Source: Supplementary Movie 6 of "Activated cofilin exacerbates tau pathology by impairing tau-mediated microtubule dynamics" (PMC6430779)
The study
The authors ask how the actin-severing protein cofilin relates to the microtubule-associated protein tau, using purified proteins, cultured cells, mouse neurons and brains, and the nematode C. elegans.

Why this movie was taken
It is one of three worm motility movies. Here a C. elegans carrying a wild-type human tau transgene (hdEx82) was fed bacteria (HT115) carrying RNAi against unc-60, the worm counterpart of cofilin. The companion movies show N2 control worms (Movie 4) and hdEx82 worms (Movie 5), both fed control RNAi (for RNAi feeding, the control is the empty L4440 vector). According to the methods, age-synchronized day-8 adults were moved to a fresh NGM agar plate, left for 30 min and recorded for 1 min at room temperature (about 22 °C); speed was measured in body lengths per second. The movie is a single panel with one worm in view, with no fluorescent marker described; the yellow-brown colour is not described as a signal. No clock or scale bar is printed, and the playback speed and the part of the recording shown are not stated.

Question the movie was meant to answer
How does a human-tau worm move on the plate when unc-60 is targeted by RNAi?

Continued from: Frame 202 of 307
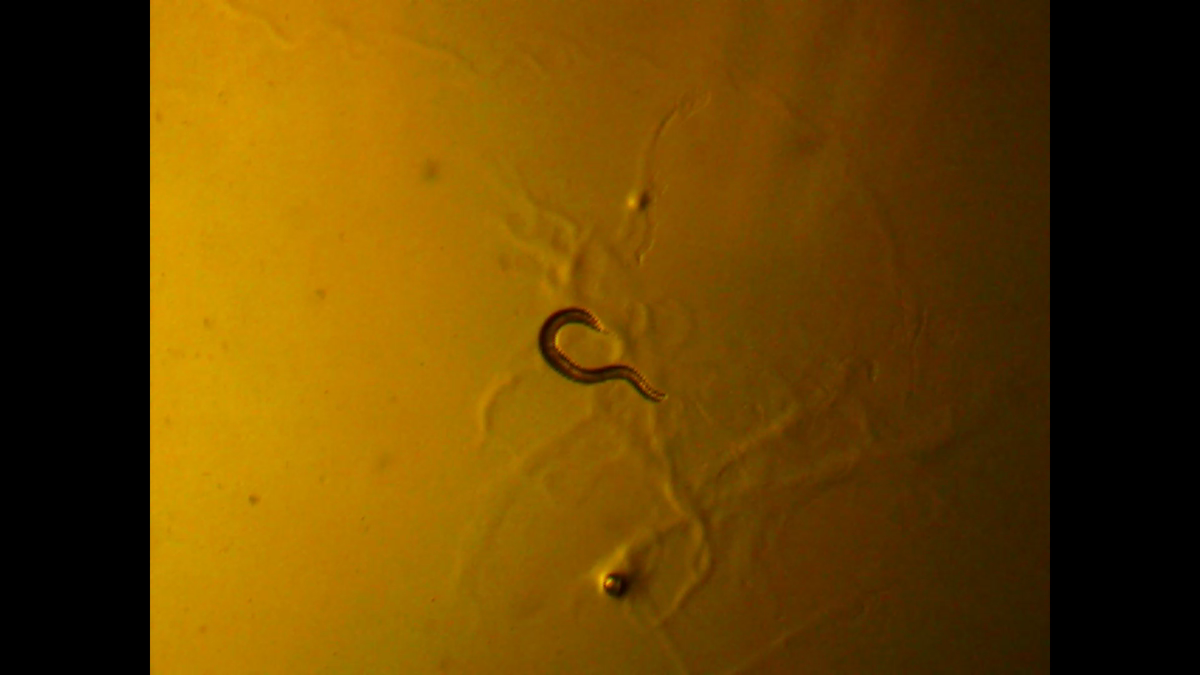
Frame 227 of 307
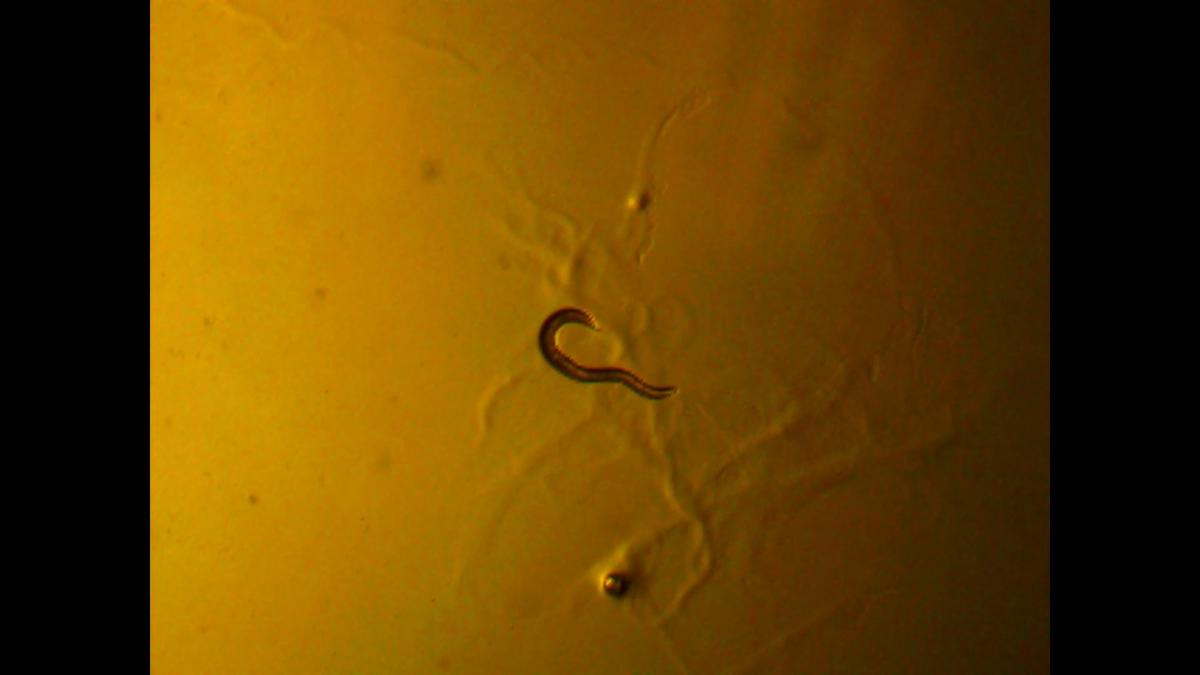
The worm is still crawling forward slowly, and the newest head bend is growing into a body bend. The likely head advances by a little under a body width, with its tip now turned clearly toward the side of the mid-body hook. The bend reaches a short way behind the tip, so contraction on that side is probably spreading from head muscle into anterior body wall muscle. The tail withdraws by roughly half a body width along its own curve while the hook stays in place, so sliding continues.

The counter-bend behind the head persists but becomes shallower, unlike the near-complete loss seen in the earlier C phase. Muscle on that side has probably partly relaxed before the bend moved far tailward. Shallow bends push less firmly against agar, which could contribute to the small gain per swing. Declining motor drive or weak muscle could cause this, as could normal wave adjustment; neither is specific to tau or unc-60 RNAi.

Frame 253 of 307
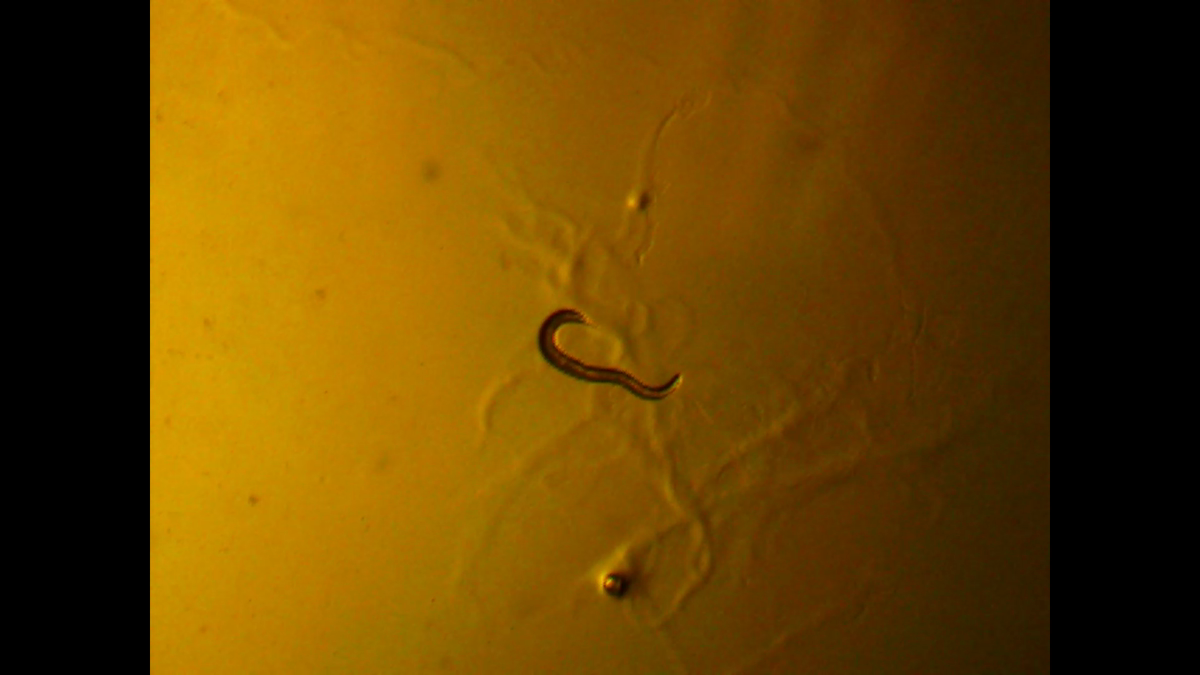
The worm is building its newest head bend into a stronger anterior bend while it keeps creeping forward. The likely head curls steadily toward the side of the mid-body hook, its tip moving about two-thirds of a body width, mostly sideways. The bend just behind the tip stays in nearly the same place on the agar as it deepens, so anterior body is probably feeding into a held contraction. The tail withdraws by roughly half a body width along its curve, and the body in front of it slips past the hook at the same rate.

The counter-bend between this bend and the hook flattens further as it travels tailward, and that stretch of body shifts slightly sideways. Forward progress does not slow as this happens, so the deep bends on either side are giving enough grip. A similar flattening came before the earlier C, so contraction on that side may be the weaker of the two. Uneven motor drive or muscle strength could explain it, as could steering toward the hook side; one worm cannot assign it to tau or unc-60 RNAi.

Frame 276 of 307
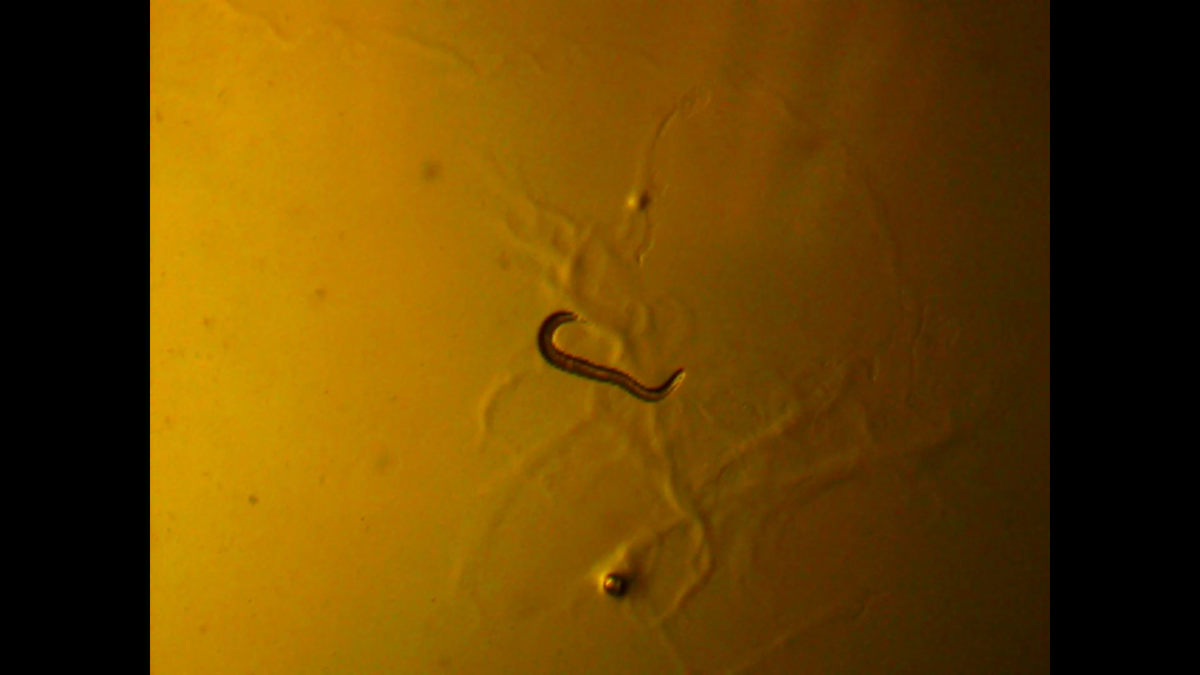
The worm keeps creeping forward as its head motor system begins to release the bend it had been building. The likely head extends by about a third of a body width and its curled tip opens toward straight, while the bend behind it persists in nearly the same place on the agar. The anterior body is therefore probably sliding into that bend, passing the contraction tailward relative to the body as tip muscle relaxes, perhaps before the next swing to the other side. The tail withdraws by about half a body width along the hook, although its faint tip limits that estimate.

The counter-bend spreads out and flattens a little more but does not vanish, so the body has not closed into another C. The wave is shallow on that side but still ordered, with the bends keeping their sequence from head to tail. Low rhythm rate or weak force from aged muscle remains a better fit than lost coordination, without showing what tau or unc-60 RNAi contributes.

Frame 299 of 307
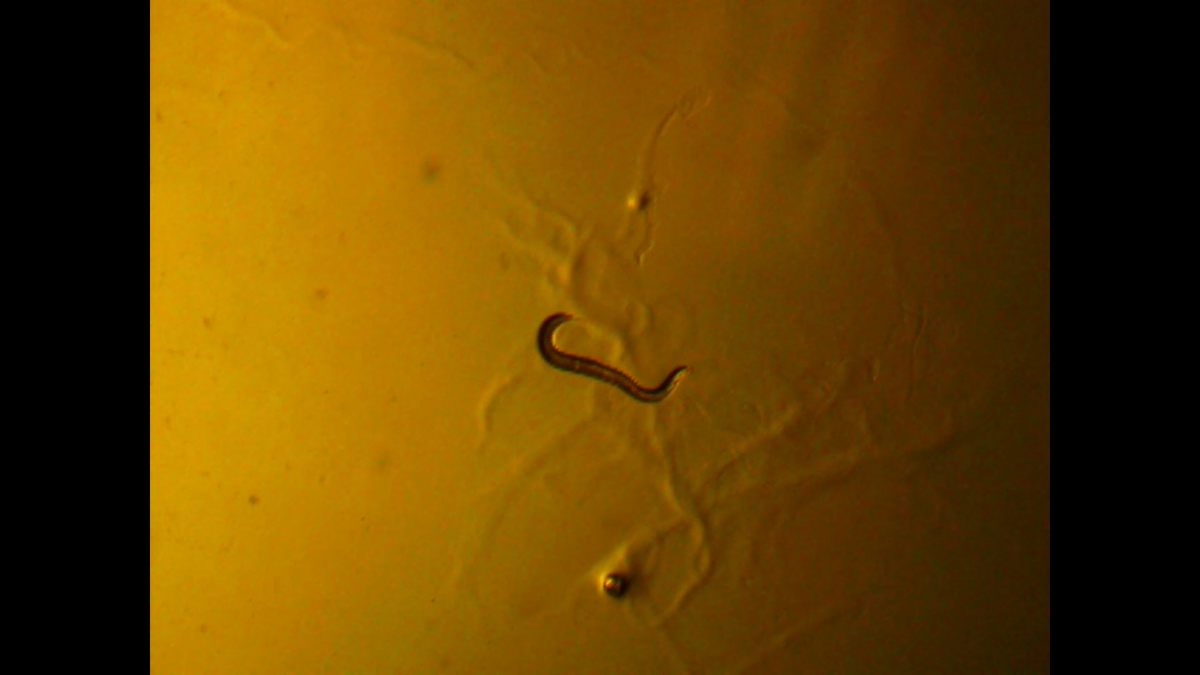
The head motor system has switched sides again, starting the next bend of forward crawling and bearing out the release suggested last time. The likely head first edges forward with its tip still toward the hook side, then its tip turns outward past the middle of the interval. The bend behind it stays in place on the agar while the tail withdraws by about a third to half a body width, so the body is still sliding through its own curves. The counter-bend behind that persists, so alternation is preserved.

The previous outward swing began around frame 90, so this head cycle took roughly 200 frames. The one before was much shorter: the head was already turning outward by about frame 10, some 80 frames earlier. The rhythm is therefore irregular as well as slow. In the companion clip the N2 control worm completes a head cycle in about 75 frames, so if both play at the same rate this worm's recent swings are more than twice as slow. Slow rhythm probably limits speed, though slow muscle or age could set that pace. Any effect of tau or unc-60 RNAi needs population speeds.

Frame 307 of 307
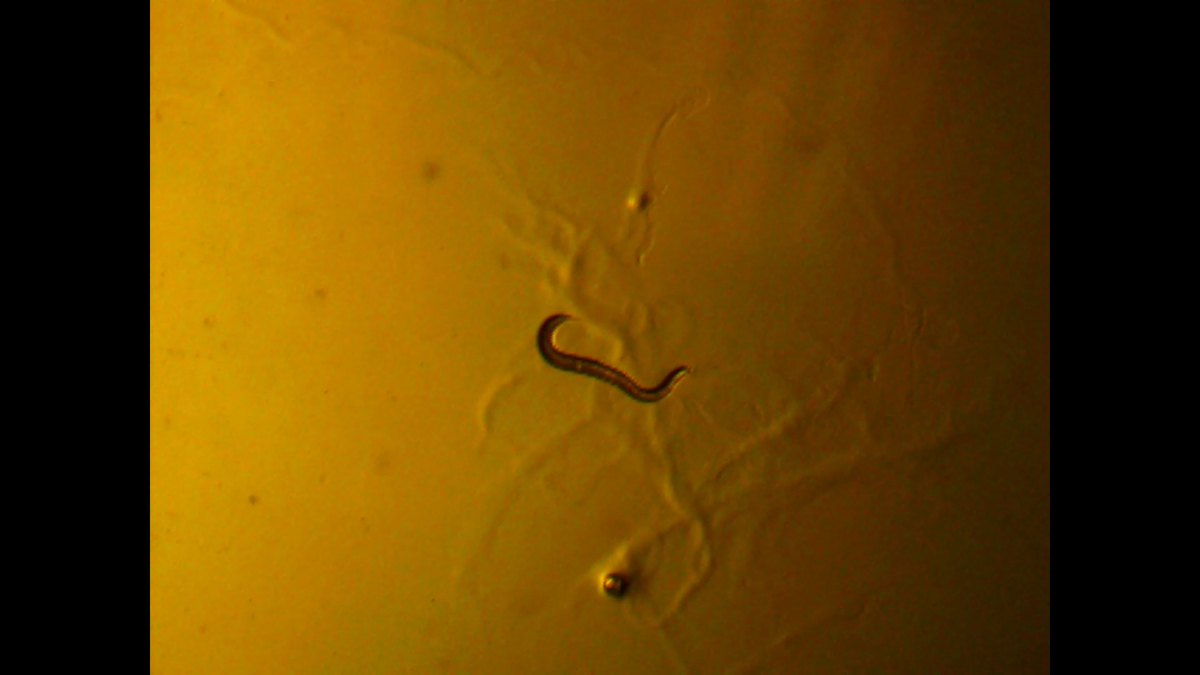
The head motor system is continuing the outward swing it had just begun, and the rest of the body holds its wave. The likely head tip turns slightly farther away from the hook side and edges forward by a fraction of a body width, while the bend behind it and the hook stay in place. Muscle on the outer side of the tip is probably now taking over, but the new bend has not yet visibly spread into the anterior body. Any tail withdrawal is too small to be sure of.

The clip therefore ends with the worm able to alternate head bends and slide through an ordered wave. Small, steady steps have carried it a little under half a body length, and the hook that began in the front half of the body now lies near its tail. The rhythm looks slow, but its true rate depends on an unknown playback speed. Movement persists under unc-60 RNAi, but whether the RNAi eased tau's effect, did nothing or weakened muscle cannot be read from this worm alone.

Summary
Head and body motor neurons excite muscle on one side while inhibiting the other. Bends laid down at the head travel tailward, and their push on the agar drives the worm forward. The worm slid head first at a nearly constant, slow pace from close to the start, while its deep hook stayed almost fixed on the agar. The head swung outward (by frame 14), toward the hook side (from about frame 40), outward again (from about 90), back to the hook side (from about 190) and outward once more (from about 290). The first counter-bend died out as it travelled, which closed the body into a C around frames 69-84 without stopping progress; the next one persisted.

The body passed through the hook until that bend lay near the tail, a gain of a little under half a body length. Real times are unknown, as is how much tau or UNC-60 is present.

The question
This worm crawls forward with ordered, mostly alternating bends, advancing about 0.45 body length without a clear pause. Frames 1, 53, 142, 253 and 307 show the head advancing and the tail withdrawing. The movie describes the movement but not its cause or true speed. If the clip spans a full minute, speed is about 0.008 body lengths per second; if it plays in real time over about 10 seconds, about 0.045. Real time is more likely: the N2 companion (Movie 4) would otherwise take some 14 seconds per body-wave cycle, implausibly slow for a wild-type worm crawling this smoothly.

Per frame, the N2 worm moves nearly four times faster in body lengths. The hdEx82 control-RNAi worm (Movie 5) swings its head once but its body stays in place. This worm therefore falls between them, in line with the partial rescue the authors' legend describes. One worm per group cannot establish it; population speeds and a non-tau unc-60 RNAi control are needed.

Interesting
First, the bends pass along the body with little slip and at steady speed (frames 1-307). Traction and wave relay therefore seem sound. Most of the gap to the N2 worm comes from rhythm: recent head cycles last roughly 150-200 frames against about 75, while ground gained per cycle is only modestly lower. I am fairly confident of the low slip, less of the cause, since only two or so cycles are seen and the first was short. Timestamped curvature kymographs with muscle calcium imaging would separate slow motor drive from slow muscle.

Second, counter-bends fade as they travel (lost by frame 84, weak again from about 227), while hook-side bends stay deep. This could be steering, or uneven dorsal-ventral drive. In another neuronal wild-type tau line, worms are sluggish with distorted sinusoidal movement (PMC4847334), but confidence is low from one worm. Longer tracking with dorsal and ventral calcium imaging would test for a bias.

Third, the muscle still makes deep bends, so severe contractile failure from loss of UNC-60B, the muscle isoform (PMC3469465), is unlikely here, though milder weakness is possible. Confidence is moderate, because knockdown is unmeasured. Phalloidin staining, UNC-60 isoform levels, and neuron- or muscle-restricted RNAi, with and without tau, would show where it acts.

